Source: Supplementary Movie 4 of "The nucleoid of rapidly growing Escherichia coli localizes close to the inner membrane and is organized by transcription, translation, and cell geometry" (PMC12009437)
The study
The authors use super-resolution and live-cell microscopy to examine how the E. coli nucleoid (chromosomal DNA) is arranged in the cell, and test what drugs against cell wall synthesis, transcription, translation, protein translocation and DNA replication do to it.

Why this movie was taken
It is a live-cell counterpart to fixed-cell time points of treatment with MP265, an A22 analog that inhibits MreB polymerization. Cells lie under agarose pads containing 25 µM MP265 at room temperature. Red is H-NS-mScarlet-I, a nucleoid-associated protein marking the nucleoid; cyan is MreBsw-sfGFP, a cytoskeletal protein of the elongation machinery. Confocal time series, denoised and bleach-corrected. Three blocks, left to right, are recordings started 18, 65 and 134 min after immobilization under the pads (left stamp); each is a grid of cropped cells or small groups, with some tiles empty. The text does not say whether the same cells recur between blocks. Right stamp: time within each recording, 0 to 495 s, 100 frames (about 5 s apart). Scale bar 2 µm.

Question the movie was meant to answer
How are MreB and the nucleoid distributed in live cells exposed to MP265, and does this, or cell shape, differ within a recording or between exposure times?

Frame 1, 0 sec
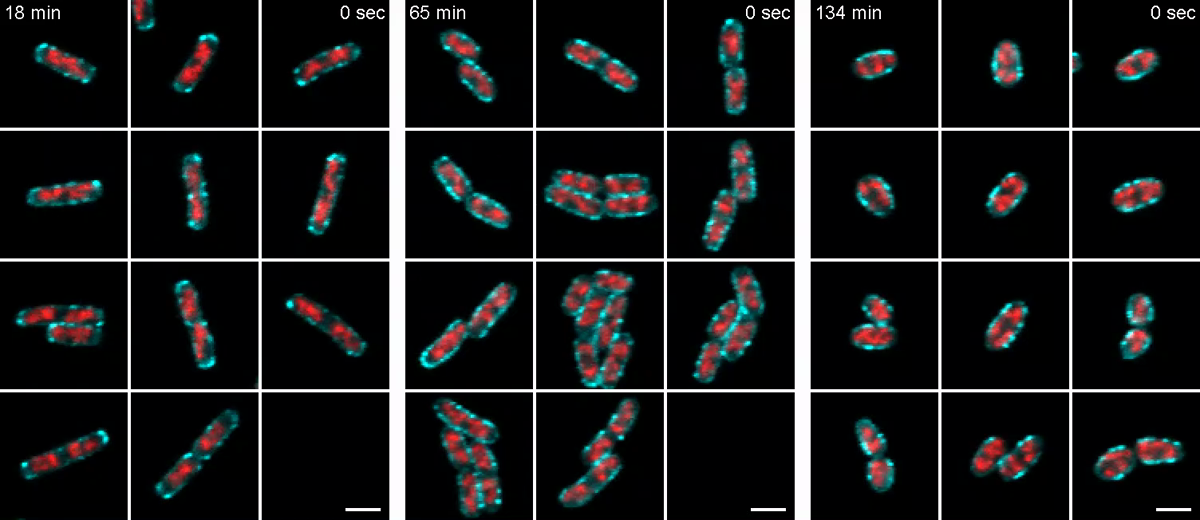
Each E. coli cell here is a rod whose shape depends on the elongasome. MreB normally forms short filaments beneath the inner membrane that orient cell wall synthesis around the circumference, so the cell lengthens while holding its width; the FtsZ-based divisome builds septa separately. The nucleoid, marked by H-NS, fills the cell interior, and transcription, coupled insertion of membrane proteins and crowding are thought to influence its position. MP265 blocks MreB polymerization, so the experiment asks what happens to cell shape, MreB and DNA when this guidance weakens.

At 18 min the cells are still slender rods (single cells about 4.3-7.5 by 1.5-1.6 µm), with MreB in peripheral puncta and often bright at the poles. Untreated E. coli MreB avoids the poles (PMC6052060), so these caps already look like a drug effect. Nucleoids run along the axis, often in two or more lobes. By 65 min most cells are shorter and sit in pairs or clusters, suggesting division continued under the drug. By 134 min they are short ovoids about 2 µm wide, as expected if division outpaces elongation and width control fails, though shared lineage between blocks is unknown.

MreB remains patchy at the envelope in all three blocks, so it has not simply dispersed into the cytoplasm; whether these patches are residual filaments or membrane-bound clusters cannot be told from one frame. DNA stays interior, its lobes more compactly arranged in the ovoids, and in the roundest ovoid H-NS already borders a darker centre.

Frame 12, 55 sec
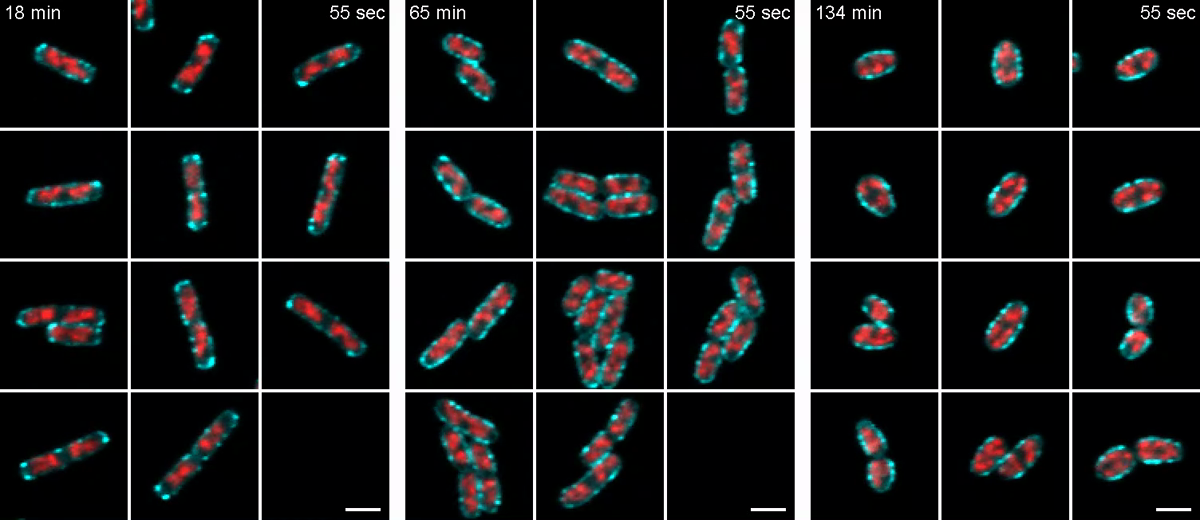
Two 65-min cells swing about the point where they meet, while MreB redistributes locally along every envelope. The pair is nearly in line at the start; over this minute the angle between the cells opens from about 12° to 26° and their centres draw about 0.25 µm closer, smoothly from frame to frame and without either cell changing shape. These are probably sisters whose septum is already closed and whose last wall link is yielding, so that they hinge and slide past each other; in E. coli, amidases split the wall shared by daughters (PMC5533458). A push from the pad could also turn them. No other cell visibly rounds or divides, so the shape differences between blocks must build up over many minutes.

MreB puncta along the cell sides brighten, fade and change spacing within several frames, whereas the brighter polar accumulations in several 18-min rods persist. In untreated E. coli, wall synthesis drives MreB filaments around the circumference, so they cross an optical section as transient spots. Here no directed path can be followed; residual filament motion, diffusion of membrane-bound clusters and denoised noise all remain possible.

H-NS signal shifts modestly within each nucleoid, but DNA stays interior and lobes do not clearly separate or fuse, even in the ovoid cells or the turning pair.

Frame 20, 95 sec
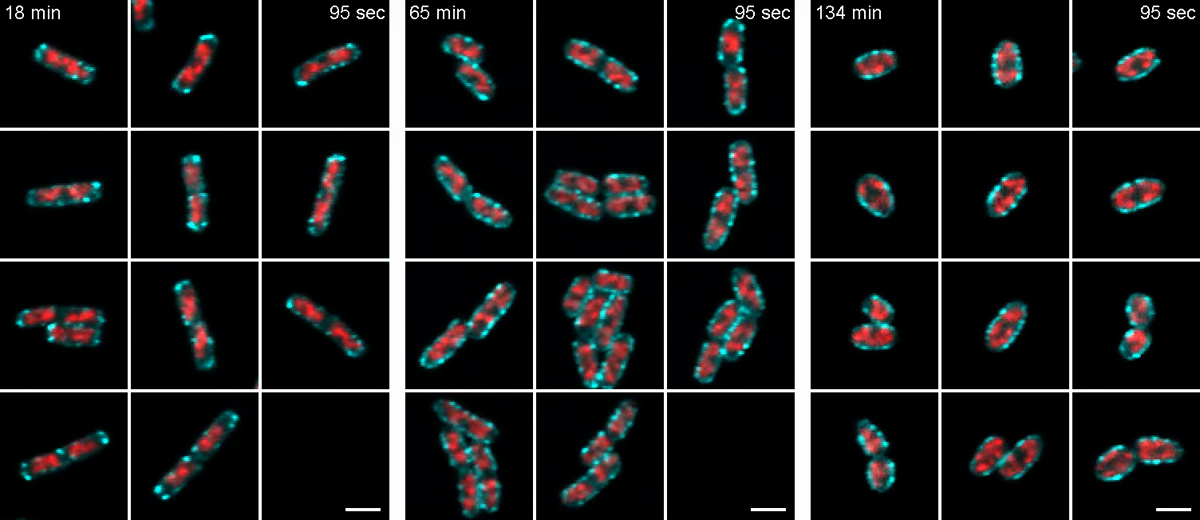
The turning 65-min pair slows and settles, and the nucleoids keep their overall layout while MreB goes on rearranging at the envelope. The angle between the two cells gains only about 5° more over these 40 s and their centres hardly approach further, as if a hinge had yielded and the cells now rest against each other.

In several 134-min ovoids H-NS borders a darker centre, seen most clearly in the roundest single cell, and this arrangement recurs as individual H-NS patches flicker. DNA in these cells lies partly around the periphery, close beneath the MreB layer. Coupled transcription, translation and membrane insertion could hold DNA there, with ribosome-rich cytoplasm probably filling the gap, but neither is labelled and one optical section cannot give the full three-dimensional shape.

MreB spots on the lateral walls still change within a few frames without a traceable direction, while bright poles persist in many 18-min rods. Strong foci between touching 65-min cells may combine two adjacent envelopes, so they need not mean recruitment to contacts. No single cell visibly changes shape or completes division, so MreB rearrangement remains much faster than remodelling of the wall.

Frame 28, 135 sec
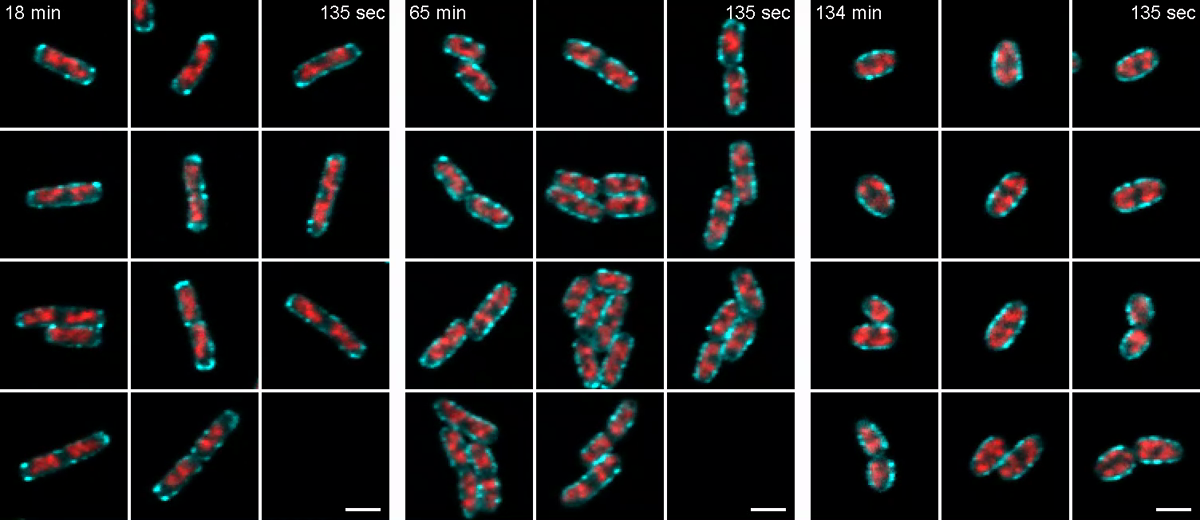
The cells keep their shape and nucleoid layout while MreB continues to rearrange along the envelope. Between touching cells in a large 65-min cluster, separate MreB spots give way to a more continuous line late in the interval. That could be clusters spreading along two adjoining membranes. However, the MreB pattern of many other 65-min cells changes together between about 115 and 130 s and outlines become smoother, while the 134-min cells show no such step; a focus change in the 65-min recording is therefore more likely than MreB repolymerizing under the drug.

H-NS lobes in the 18-min rods keep their spacing, and the bright polar MreB sits mostly beyond the ends of the DNA. In the roundest 134-min cell H-NS still surrounds a darker centre as clearly as before, which supports a peripheral nucleoid. The hinged 65-min pair holds the angle it reached. In another 65-min pair, still in line, a waist of about 1.3 µm lies between two separate nucleoids, so this cell is already partly constricted; any deepening over these 40 s is too small to see.

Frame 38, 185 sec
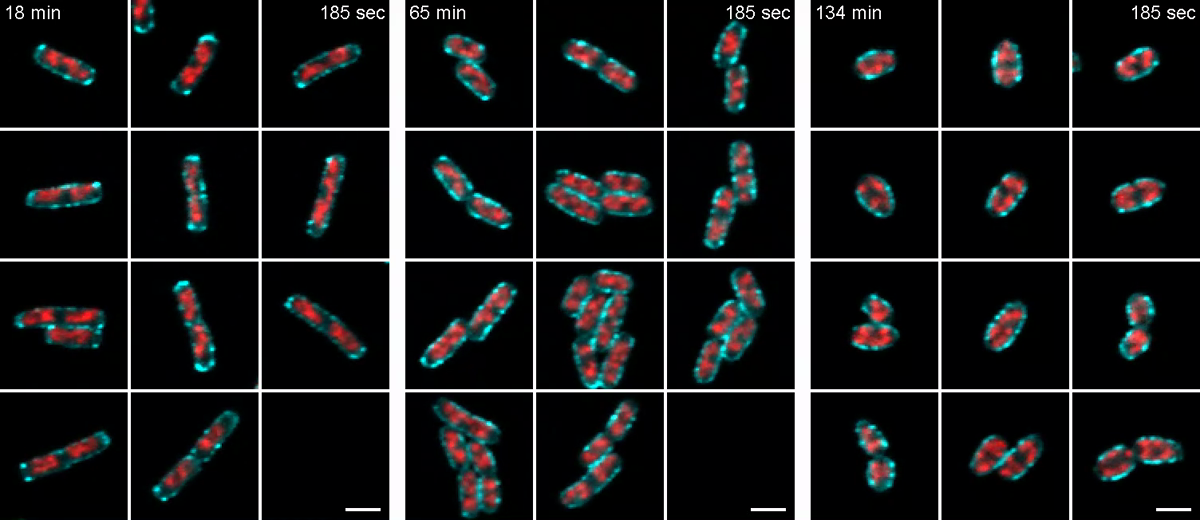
A straight 65-min pair buckles: between 175 and 180 s, within a single 5-s step, the angle between its two cells jumps from about 9° to 18°, and by 185 s the pair is clearly bent while each cell keeps its length. A change this abrupt, after minutes of near-straight alignment, fits the sudden failure of a last wall link between sisters under stored stress better than growth, which would bend them gradually; a wall label would be needed to show the break. In a four-cell 65-min group, the dark notch between two side-by-side pairs closes from about 150 s as the cells tilt and the pairs slide together. The two movements start at different times and leave neighbouring tiles in place, so stage motion does not explain them.

MreB keeps exchanging between patches. Contact foci between touching 65-min cells stay bright throughout rather than fading, probably because two membranes add together there.

The polar MreB of many 18-min rods remains comparatively steady. Anionic lipids at E. coli poles exclude assembled MreB but can bind its disassembled form (PMC7719821), so the caps may be MreB released from filaments by the drug. In the 134-min ovoids, MreB patches ring the outline instead.

H-NS partly fills the dark centre of the roundest ovoid around 150-180 s, then the gap reopens, so this arrangement is not constant.

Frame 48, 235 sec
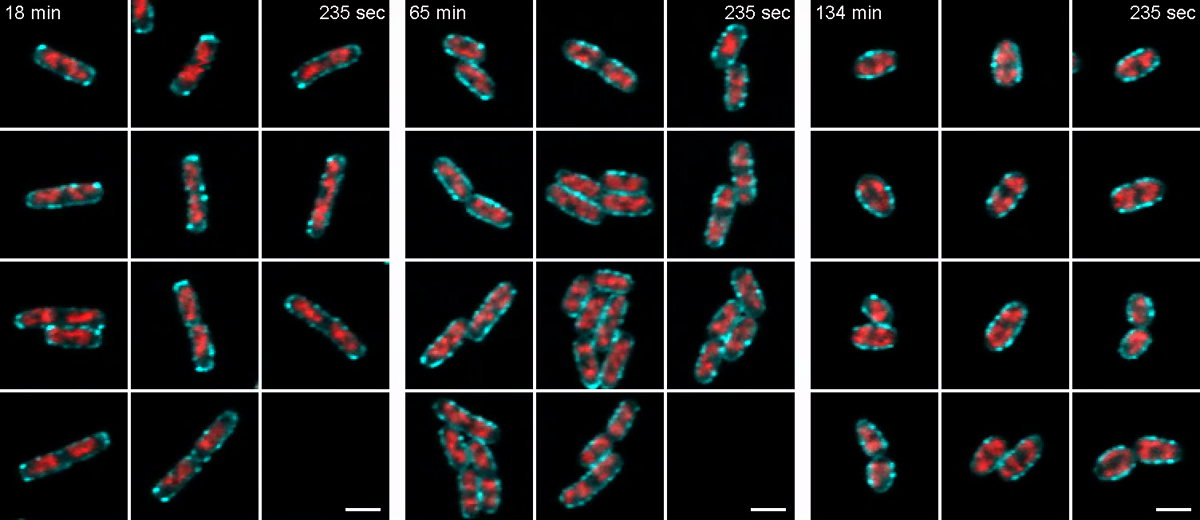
The bent 65-min pair holds its new shape, with the angle opening slightly further to nearly 30°, so the buckling was a lasting release and not a flicker. MreB patches meanwhile keep rearranging at the envelope within seconds to tens of seconds.

Division is also advancing in the ovoids. In one 134-min cell H-NS, spread along the cell at the start, has now drawn into two lobes with a dark gap between them, the arrangement expected before a septum forms. In a 65-min pair still in line, the waist between the nucleoids is a little narrower than at the start, about 1.25-1.3 against 1.4 µm; the change is near the resolution limit.

A 65-min cell in one chain shows a clearer gap between its two H-NS lobes from about 210 s. The lobes barely change position, so this is better explained by DNA fluctuating within a nucleoid already divided into lobes, or by a small focus change, than by active segregation.

A second 134-min ovoid, one of a touching pair, now shows H-NS around a darker centre as clearly as the roundest cell does. Because MreB keeps changing beside these nucleoids, individual MreB patches are unlikely to be pinning the DNA in place; slower influences such as cell geometry or membrane-coupled expression remain possible.

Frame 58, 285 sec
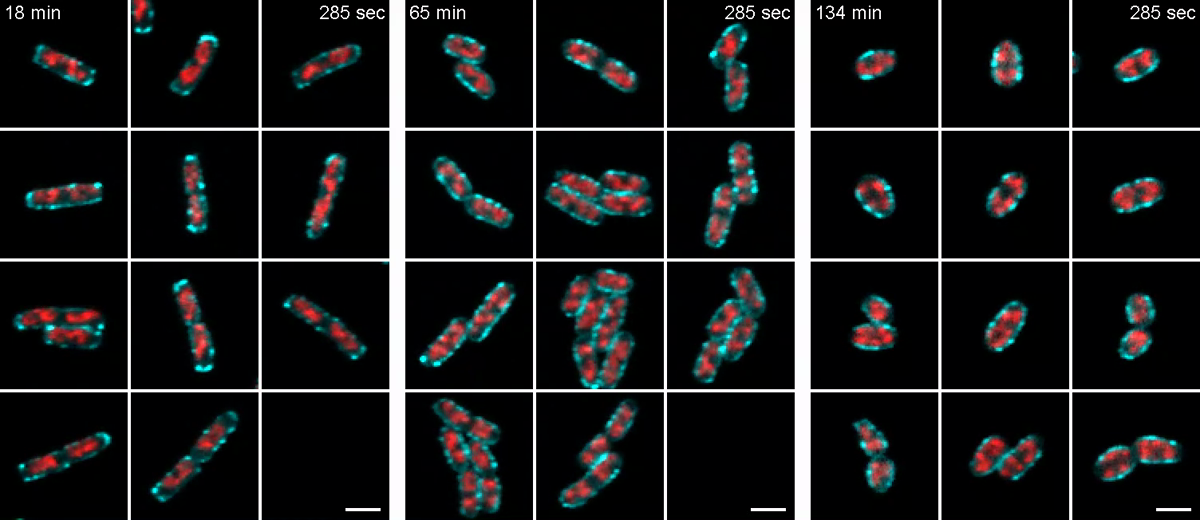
The 18-min rods are still growing: every single rod measured is longer than at the start, by about 3% on average after nearly five minutes, a change too slow to see between neighbouring frames. Elongation therefore has not stopped after some 20 min under MP265. In the 65-min groups, cells pressed end to end also slide alongside each other; one pair has brought its centres about 0.35 µm closer since the start, probably because growing daughters push past one another once their septum no longer holds them in line.

MreB keeps regrouping along the envelope within seconds to a minute. In the large 65-min cluster, it again forms a nearly continuous line between two neighbours around 250-260 s, then looks more broken by 285 s. Its coming and going fits small clusters passing through two adjoining membranes, or a focus change, better than stable filament regrowth.

H-NS in the roundest 134-min ovoid still surrounds a darker centre, but in the touching cell noted at 235 s the gap is less distinct by the end, so that DNA may shift in and out of the optical section. In the ovoid whose nucleoid had drawn into two lobes, the gap between them has become darker still.

Polar MreB remains prominent in several 18-min rods, so the caps outlast most sidewall patches, consistent with slower exchange there, though exchange itself is not measured.

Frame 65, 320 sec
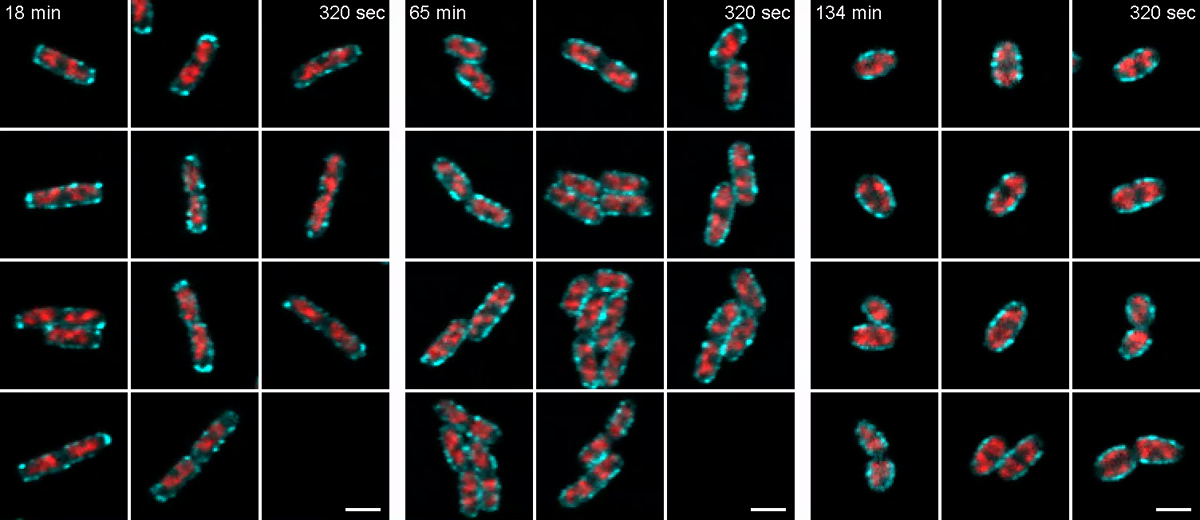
MreB accumulates at a cell contact while one ovoid begins to constrict. In the large 65-min cluster, around 305-320 s a strong MreB focus builds where neighbouring cells touch, at a spot that was only moderately marked at 285 s; its signal rises by about 40% relative to the surrounding envelopes. It strengthens without a matching rise around the cluster, so a general focus change explains it poorly. Small MreB clusters could be converging there or entering the optical section, in one membrane or in both. No septum or change in contact accompanies it, and H-NS lobes next to the focus stay in place, showing no quick response of the nucleoid to local MreB.

In the 134-min ovoid whose nucleoid has split into two lobes, the outline now dips inward on one side, opposite the dark gap between the lobes. This is probably an early, lopsided division constriction, which would mean the divisome can still work in cells that have lost rod shape; FtsZ is not labelled.

The roundest 134-min ovoid keeps its darker centre, and one cell of a touching pair shows a similar gap at 320 s, which fits a peripheral arrangement that is intermittently visible. Polar MreB caps persist in several 18-min rods.

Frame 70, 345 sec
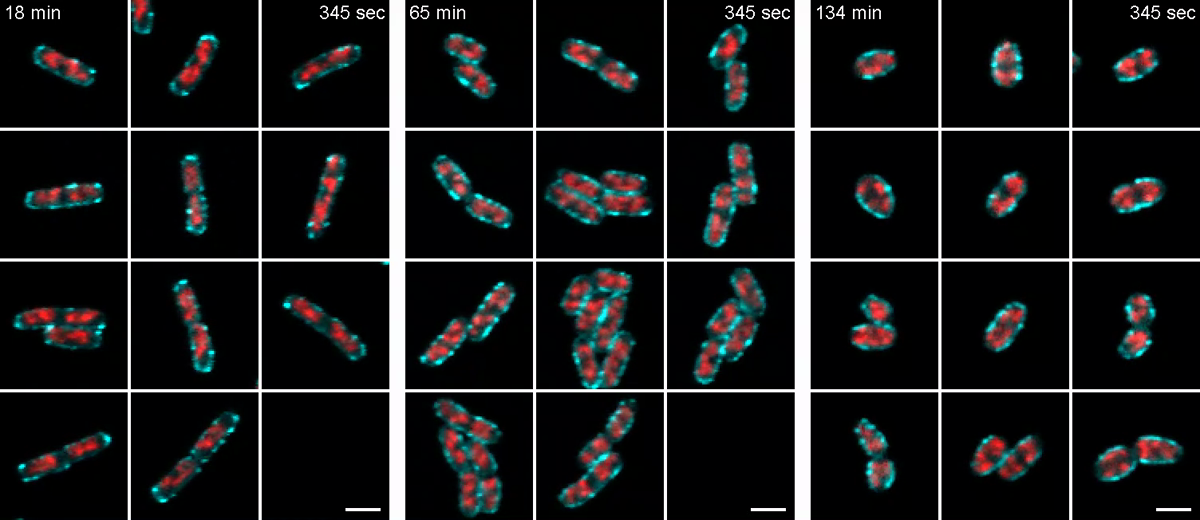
MreB at the contact in the large 65-min cluster stays enriched and changes form. The compact spot of 320-325 s stretches from about 335 s into a short, bright streak along the boundary that is still there at 345 s. Membrane-bound clusters could be spreading or aligning along one or both adjoining envelopes. Because two membranes overlap here, the streak cannot be taken as one filament regrown under MP265. The nucleoid lobes beside it keep their positions, and the neighbours neither separate nor deepen a septum.

In several 18-min rods the polar MreB caps look dimmer at 345 s than at 320 s. The MreB pattern of these rods shifts together around 335-340 s, so a small focus change probably contributes. MreB still marks these poles.

H-NS in the roundest 134-min ovoid still leaves a dark central gap. The one-sided notch persists in the ovoid with a split nucleoid, so it is not a passing flicker. Wall remodelling is too slow to follow over these 25 s, but it is under way: the 18-min rods are now about 4% longer than at the start, and the previously straight 65-min pair stays bent at about 30°.

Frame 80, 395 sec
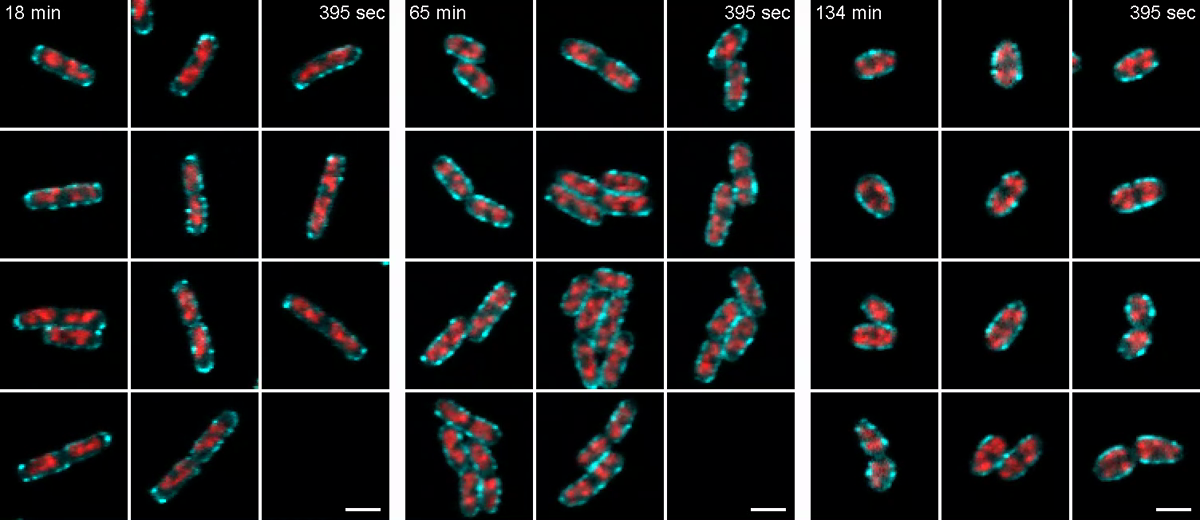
Division-related shape change continues slowly while MreB assemblies at contacts shift. In the 134-min ovoid with two nucleoid lobes, the notch between them is now plain and gives the cell a lopsided dumbbell outline, with the H-NS gap still open behind it. Constriction at this pace, over minutes at room temperature, fits division going on in a cell whose width control has failed.

In the large 65-min cluster, the MreB streak along the shared boundary is bright near 355 s, looks more beaded by about 370 s, and remains enriched at 395 s; its signal dips by only about a tenth in between. In a neighbouring 65-min group, a compact MreB focus where cells touch peaks around 360 s and has weakened clearly by 395 s. These differently timed changes within one recording argue against a common focus drift. Membrane-bound MreB clusters probably meet and disperse, or move through the optical section; even the lasting enrichment needs no filament regrowth under MP265.

H-NS lobes beside both contacts keep their positions. The roundest 134-min ovoid still has its dark centre, supporting a nucleoid layout that outlasts many rounds of MreB regrouping. Polar MreB remains at many 18-min poles, with uneven brightness.

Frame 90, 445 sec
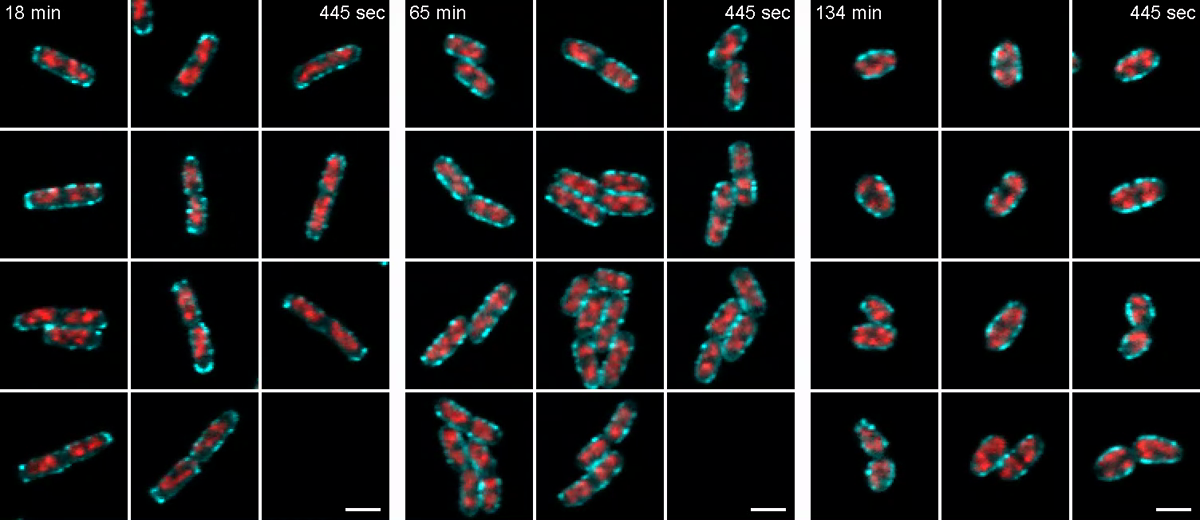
MreB continues to gather at one lasting contact on envelopes that are otherwise slowly changing. In the large 65-min cluster, MreB at the shared boundary tightens from a line around 405 s into a compact focus at about 420-430 s that begins to weaken by 445 s. The site has stayed brighter than the surrounding envelopes for about two minutes while its form shifted between spot and streak. The contact may favour MreB, perhaps simply because two membranes overlap there and their clusters add together; it need not mean that MP265-treated cells rebuild filaments.

In one 18-min rod, MreB forms a bright curved cap around one pole that is still visible at 445 s. This pole has carried such a cap for most of the recording, dimming around 340-370 s and then recovering, so the cap is better read as a persistent polar pool with a fluctuating signal than as new assembly; a slight tilt could also vary how much of it is in focus.

H-NS lobes beside the contact keep their places, and the roundest 134-min ovoid retains its darker centre. The notch in the two-lobed ovoid persists without a completed division, and the 18-min rods are about 5% longer than when recording began.

